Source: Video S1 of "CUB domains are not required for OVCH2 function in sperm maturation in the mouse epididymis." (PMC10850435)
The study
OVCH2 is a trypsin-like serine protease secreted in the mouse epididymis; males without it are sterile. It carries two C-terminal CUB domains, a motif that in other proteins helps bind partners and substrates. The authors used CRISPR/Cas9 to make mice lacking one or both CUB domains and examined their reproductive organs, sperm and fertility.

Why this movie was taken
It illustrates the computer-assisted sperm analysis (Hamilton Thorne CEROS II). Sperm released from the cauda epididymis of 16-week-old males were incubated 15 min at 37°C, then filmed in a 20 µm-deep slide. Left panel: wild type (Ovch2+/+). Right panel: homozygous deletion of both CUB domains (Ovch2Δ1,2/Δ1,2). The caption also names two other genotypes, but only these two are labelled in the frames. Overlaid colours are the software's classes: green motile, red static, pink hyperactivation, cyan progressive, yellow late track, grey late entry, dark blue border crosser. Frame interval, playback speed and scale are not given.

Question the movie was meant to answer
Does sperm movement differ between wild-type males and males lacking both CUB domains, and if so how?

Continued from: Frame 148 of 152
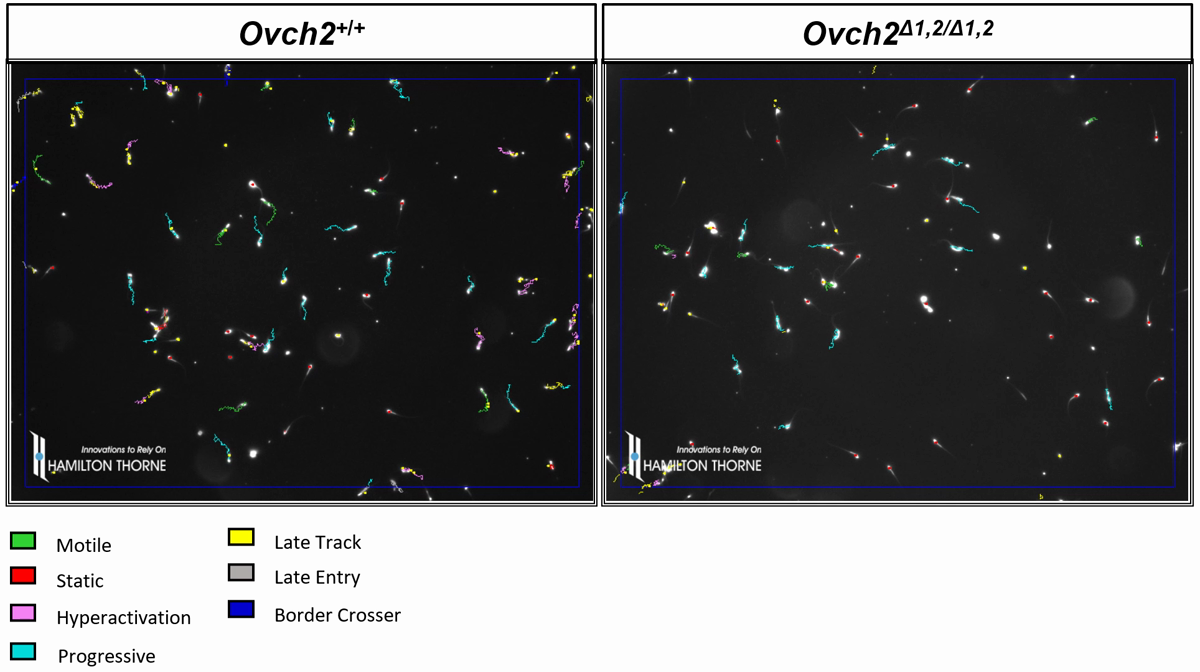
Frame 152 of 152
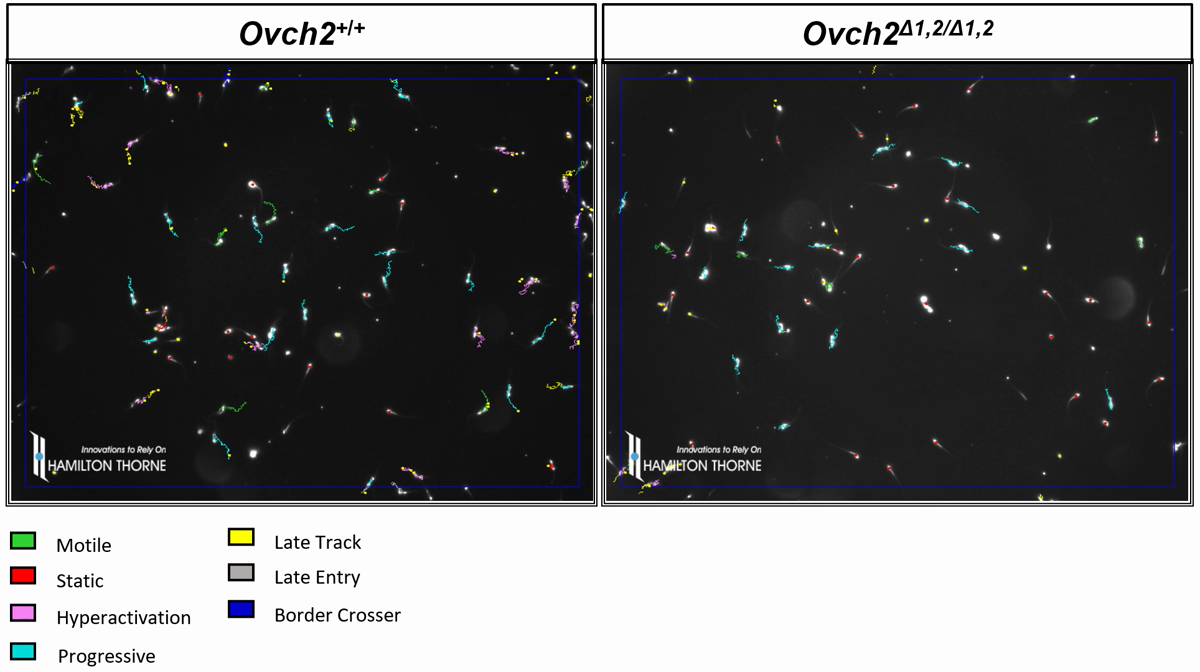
Wild-type sperm jump together to the beginnings of their paths as the recording restarts, then make small head-first gains. Several now trail their flagella again, and the merely motile cell begins its arc anew. Hyperactivated heads swing widely as they start along their winding paths, while isolated static cells hold position. Sperm lacking both CUB domains have no restart: progressive cells advance along zigzag paths, mostly by somewhat less than a head length, so their axonemes keep producing thrust.

The movie thus shows that sperm can gain forward motility in an epididymis whose OVCH2 lacks both CUB domains. Other maturation factors probably suffice for this. Progressive swimmers share the same basic movement in both genotypes; the mutant field's apparent excess of static cells and scarcity of hyperactivated tracks remain unproven differences.

Whether these males are fertile is a separate question. ADAM3 processing, uterotubal passage and mating tests would address it, whereas forward swimming at 15 min cannot.

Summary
Mouse sperm swim when dynein motors bend the axoneme using ATP. They gain this ability during passage through the epididymis, where OVCH2 is secreted. Each panel shows a short recording with completed tracks drawn over it. Both are still images until frame 41.

Wild-type sperm then swim in a loop that restarts every 15 or 16 frames (58, 73, 88, 103, 118, 134 and 149). Progressive cells advance head-first along zigzag paths, most crossing the whole path in one pass. Cells classed as hyperactivated travel nearly as far by more winding routes, and some merely motile cells turn along arcs. Isolated static cells stay put, but the heads in one clump swing continually.

Sperm lacking both CUB domains stay a still image until frame 96, move visibly by frame 98 and restart at 113, 128 and 143. Their progressive cells also advance head-first with lateral head swing. Group jumps are replay, not behaviour, so the movie shows no time course of capacitation.

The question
The movie answers this partly. Forward swimming is alike: in one pass, progressive sperm cover about two and a half head lengths in wild type and a little over two without the CUB domains (14 and 13 cells followed, ranges overlapping), with similar straightness. These domains are therefore not essential for progressive motility. The fields differ in composition. The mutant field holds about 27 static cells against about 20, and 3 hyperactivated track fragments against about 15, visible already in frame 1. One sperm can supply several fragments, and this is one field per genotype, repeated, so sampling could explain it. Equal recording length and playback rate are not stated. A small difference in speed, motile fraction or hyperactivation cannot be excluded. Fertility was not tested here.

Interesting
1. Hyperactivated fragments are common in wild type at 15 min but only three in the mutant. Two lie near its lower left edge, and the third belongs to a sperm that continues as a merely motile track, so the class depends partly on how a path is split. The difference could reflect slower calcium or cAMP signalling, or chance; low confidence. Test with many males, blinded counts at 15 min and later, flagellar waveform imaging and calcium dyes.

2. Clumps classed wholly or partly as static keep changing shape in both genotypes, as strongly as free swimmers move, and a wild-type swimmer appears to run into one (frames 77 to 82). Some static cells are therefore probably alive but held; moderate to good confidence for clumps, none for isolated static cells. Test with viability and mitochondrial dyes, an anti-sticking coating and a cAMP stimulus.

3. Three wild-type cells classed as merely motile follow strong arcs that turn the same way as viewed (frames 58 to 72 and each replay), while at least one hyperactivated cell curves the other way. They could have a biased flagellar beat, or be steered by the chamber wall. I am confident of the turns, not their cause. Test with high-speed imaging in deeper chambers and altered calcium.

